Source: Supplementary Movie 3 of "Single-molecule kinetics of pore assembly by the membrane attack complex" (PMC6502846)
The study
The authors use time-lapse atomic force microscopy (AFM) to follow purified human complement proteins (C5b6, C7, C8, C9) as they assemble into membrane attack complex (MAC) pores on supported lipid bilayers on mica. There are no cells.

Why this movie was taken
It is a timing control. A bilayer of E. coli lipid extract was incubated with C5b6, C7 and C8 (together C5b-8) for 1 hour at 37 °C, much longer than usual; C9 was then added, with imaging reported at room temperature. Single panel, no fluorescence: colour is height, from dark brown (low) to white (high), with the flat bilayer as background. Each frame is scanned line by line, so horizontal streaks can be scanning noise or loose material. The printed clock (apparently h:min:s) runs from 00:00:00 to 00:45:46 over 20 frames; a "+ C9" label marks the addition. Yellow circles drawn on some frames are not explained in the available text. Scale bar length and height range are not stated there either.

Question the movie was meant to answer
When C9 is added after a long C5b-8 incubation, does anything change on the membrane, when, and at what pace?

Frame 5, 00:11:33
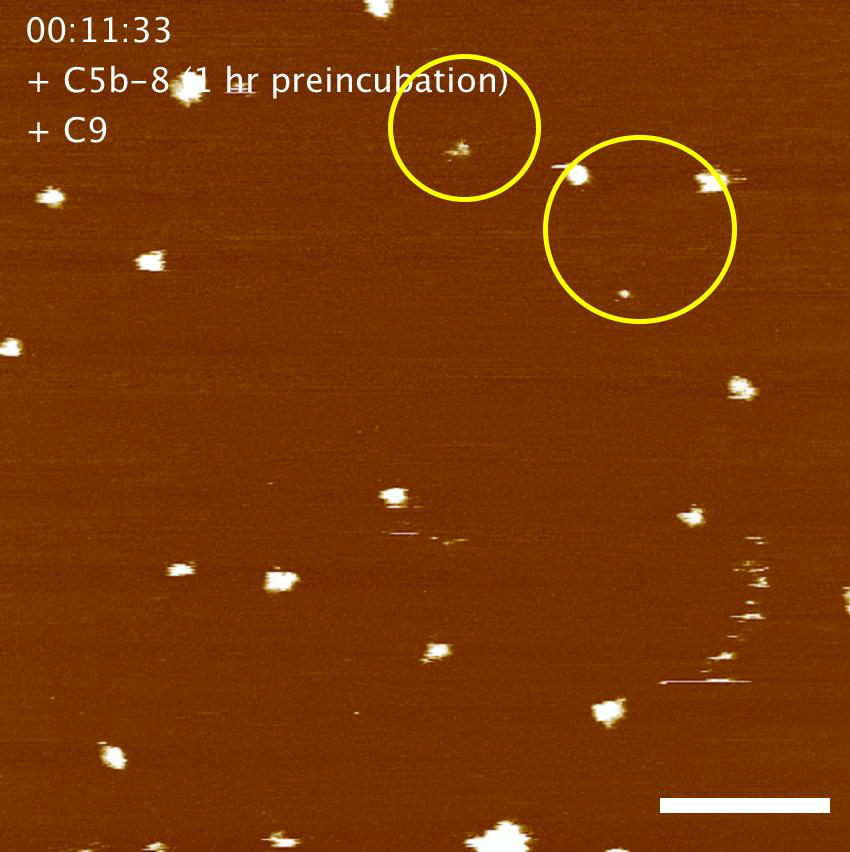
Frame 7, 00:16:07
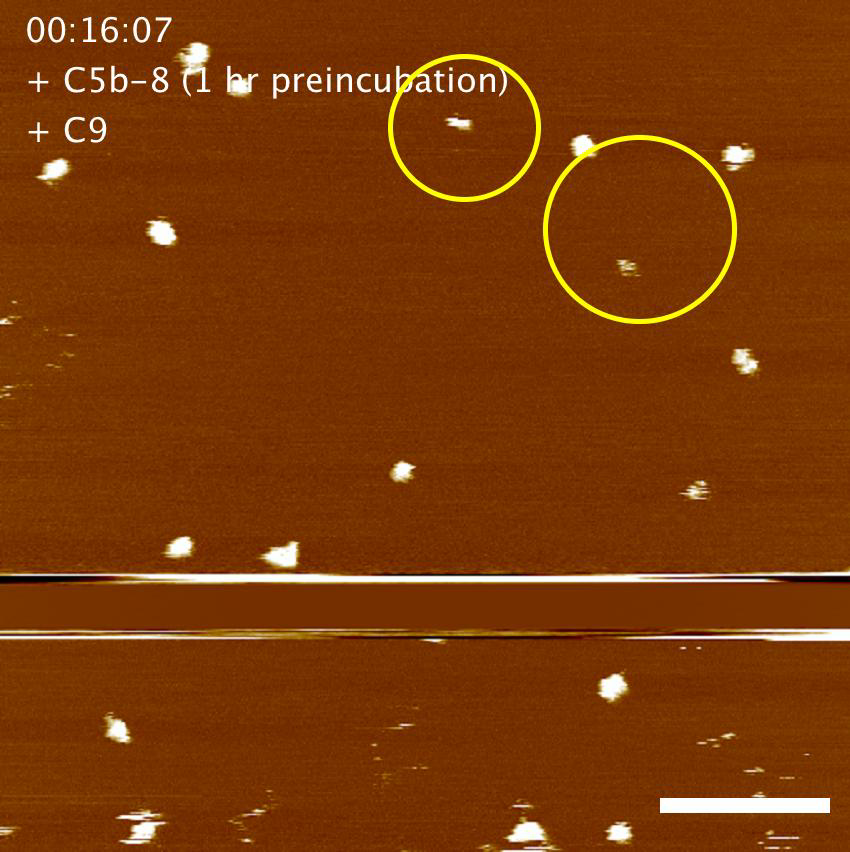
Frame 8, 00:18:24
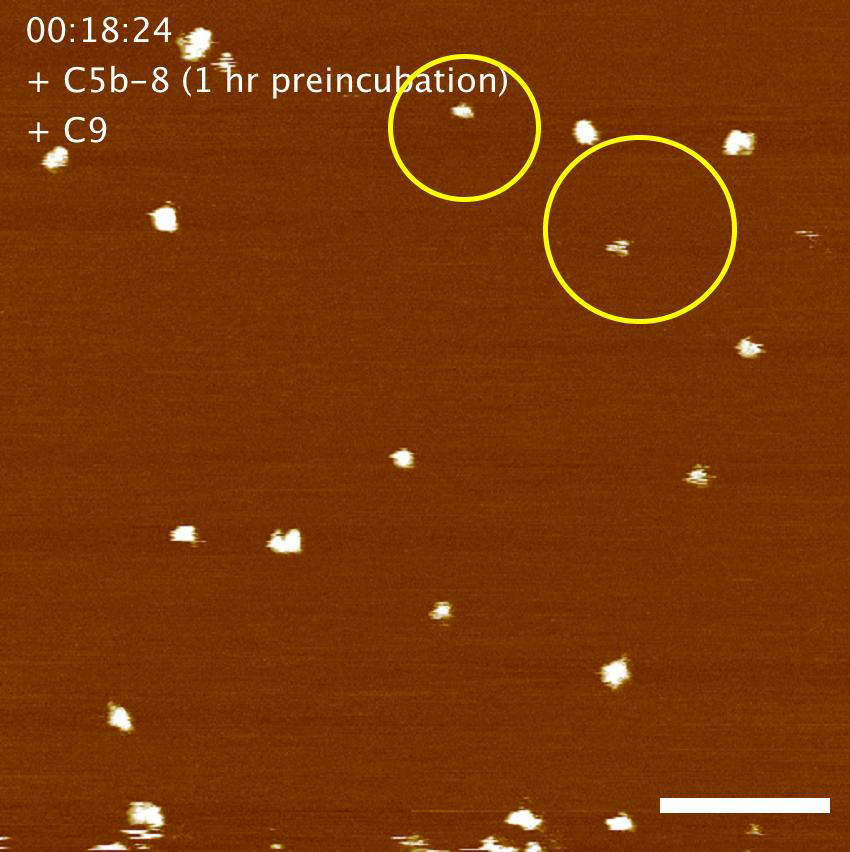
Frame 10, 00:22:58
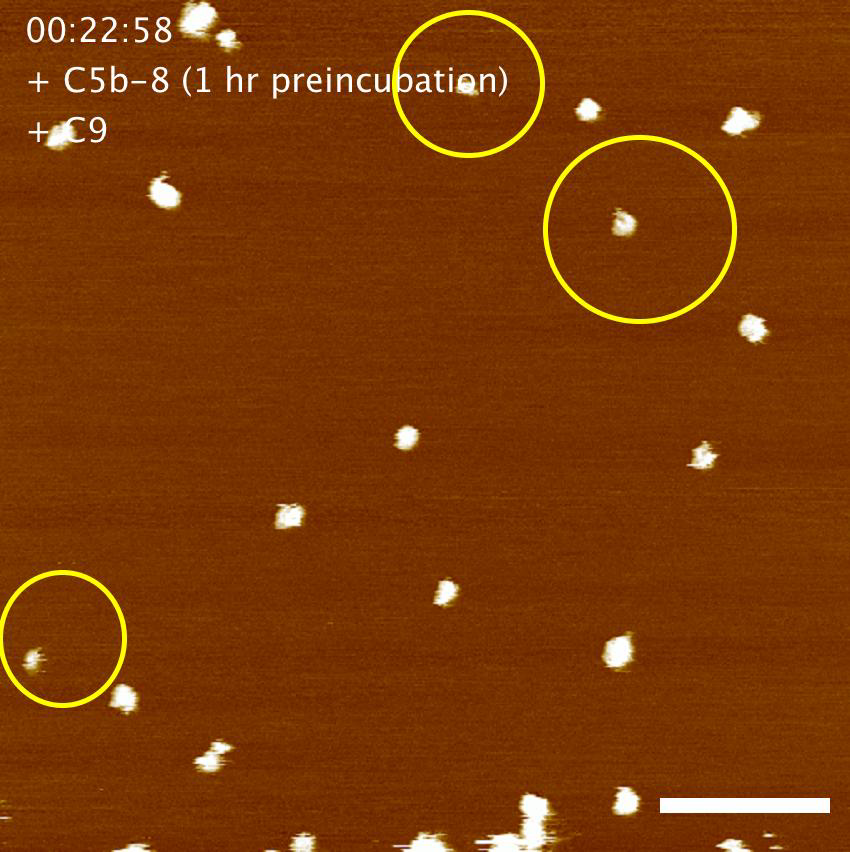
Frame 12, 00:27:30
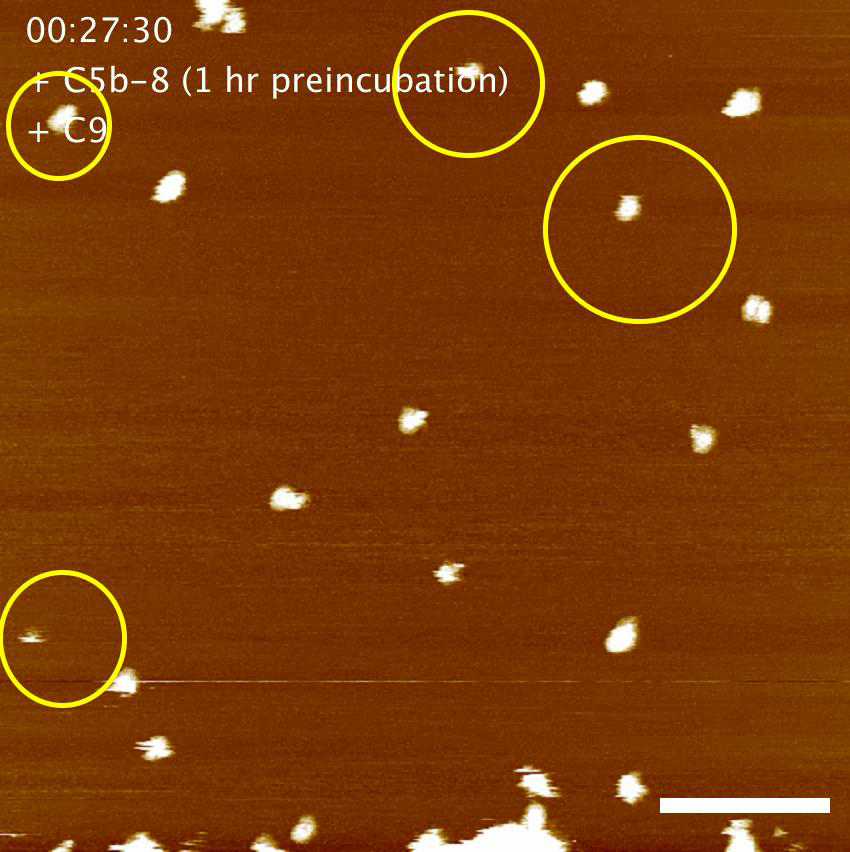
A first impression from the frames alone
A long quiet period followed by a gain over about three scans, then a near plateau. Seen: the feature stays small and variable from 00:11:33 to 00:18:24, is compact at 00:20:41, a rounder patch with a dim centre open on one side at 00:22:58, and brighter and filled by 00:25:13, after which it changes much more slowly. Established: C9 adds sequentially to C5b-8 and stops when the ring closes. Inference: the delay-then-growth course fits a slow first C9 insertion followed by faster extension. An hour of C5b-8 preincubation would then not have removed the slow step. Firmer sticking or better tip tracking could give a similar course.

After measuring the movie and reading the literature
Slow start, then growth, of one pore-sized deposit
After the last complement protein was added, one small spot on the membrane stayed faint for several minutes and then grew to pore size. The paper already shows this spot as its example of late pore formation, but neighbouring deposits also looked bigger in the same scans, so neither the exact pace nor the cause can be read from it.

First, what could not be tested or came out against the finding. There is no long C9-free control, no raw height, and only one body. The anchored-neighbour test went partly against it: 9 of 10 neighbouring deposits enlarged in the same scans.

The complement pore is built when C9 joins a C5b-8 starter on the membrane. The movie asks whether an extra hour with C5b-8 removes the wait before C9 joins. The reader picked a body that seemed to wait, grow over three scans, and stop.

The outline is there. The body is a speck or streaks in frames 5-8, compact in frame 9, round with a dim centre in frame 10 only, and filled from frame 11. Its integrated colour height rises from 30 in frame 6 to 215 in frame 11. Its footprint, roughly 45-54 nm, is near the 48-50 nm typical of Movie 2, palettes differing.

The details need correcting. Growth is under way by frame 7. A similar speck was tracked before C9 in 2 of 4 frames. The body outgrew 10 of 10 neighbours, and the normalised rise, 0.18 to 0.98 by frame 10, survives dropping any one of them. But between frames 8 and 11 it gained 2.91x against 2.64x for neighbour B, and smaller deposits gained more overall (Spearman -0.78), as the smallest body would. The late slow gain is entirely shared.

The best reading, about even odds, is a late C9 assembly on a mobile precursor, with anchoring and better tip tracking adding to the gain. Seen: a small body becomes larger, rounder and steadier, its row-to-row jitter falling as its area rises. Untested: that the added material is C9, and that the wait is first-C9 insertion. Simple sticking remains a serious rival.

The fitted width, about 590-995 s, exceeds the published 112 s and the 0-300 s range plotted. In Movie 2, at similar sampling but 37 °C, 6 of 6 scored events reached at least 0.87 of plateau in their first scan. I do not claim slow extension here from one confounded site; I say only that this site cannot by itself support the legend's 'same time scale' wording.

The source paper already reports this. Supplementary Fig. 10 circles this very body and says it forms 550 s after C9; my midpoint is 510-570 s. The main text uses the experiment to argue that longer C5b-8 incubation does not speed assembly. A later paper questions how general the first-C9 bottleneck is. The finding is ordinary for this system and in print; what remains is a measurement caveat.

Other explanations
(1) Firmer sticking or better tip tracking of an object already there: about 0.3. For: 9 of 10 neighbours enlarge in the same scans; B and E rise 2.5-2.7x; smaller deposits gain more; row-to-row jitter of the body falls from 2.0-3.6 px (frames 5-8) to 0.7-1.2 px (frames 9-12) as area rises; a speck preceded C9. Against: the body exceeds 10 of 10 neighbours and rises about fivefold after normalisation.
(2) Protein or poly-C9 aggregating onto the speck: about 0.15. For: the authors report C5b-8 aggregation here, and suggest poly-C9 in solution for the 37 °C data. Against: it levels at roughly one-pore size and then tracks the neighbours.
(3) Real, unusually slow C9 extension at room temperature, as the main cause of the ramp: about 0.05. For: an event of 112 s sampled every 137 s gives 0-1 intermediate scans, and 6 of 6 Movie 2 events were abrupt, whereas the body shows 2-7 depending on the measure and plateau. Against: Movie 2 is at 37 °C; the shared enlargement and mobility would stretch the course; n = 1.

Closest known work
Nearest: PMC6502846 (source; opened). Same body, same event, same conclusion. What is left as new is only a trace for this site and the caveat that neighbours enlarge too.
PMC8604303 (opened, passages): cites the first-C9 bottleneck as a claim of this paper, contrasts it with work where C9 binds C5b-8 and C5b-9(1) comparably, and raises C9 excess and model membranes as caveats. Nothing like this AFM trace in the passages read.
PMC6376327 (opened, passages): AFM of MAC on E. coli; no such single-site time course in the passages read.
PMC6093860 and PMC9935631 (abstracts only): structural accounts of C9 self-inhibition and of CD59 blocking C9 insertion.

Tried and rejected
Raw sigmoid over all frames (width 1266 +/- about 306 s) is driven by the late rise shared with references; not used. Upper-left circled body: its trace passes behind the printed label, so its jump to 245 in frame 8 is not trusted. Lower-left circled body: appears in frame 10 (108), dips to 61 and 50 in frames 12-13, then recovers; it does not repeat the smooth course. Ref D in frame 7 and E in frame 7 are unreliable (glitch; tracking loss). No height calibration, because colour saturates near white. Movie 2 tracks fail around its frames 24-25, so events were scored only before then; three of the six show one later value counted as intermediate or below plateau, all reach 0.87 or more at first appearance.

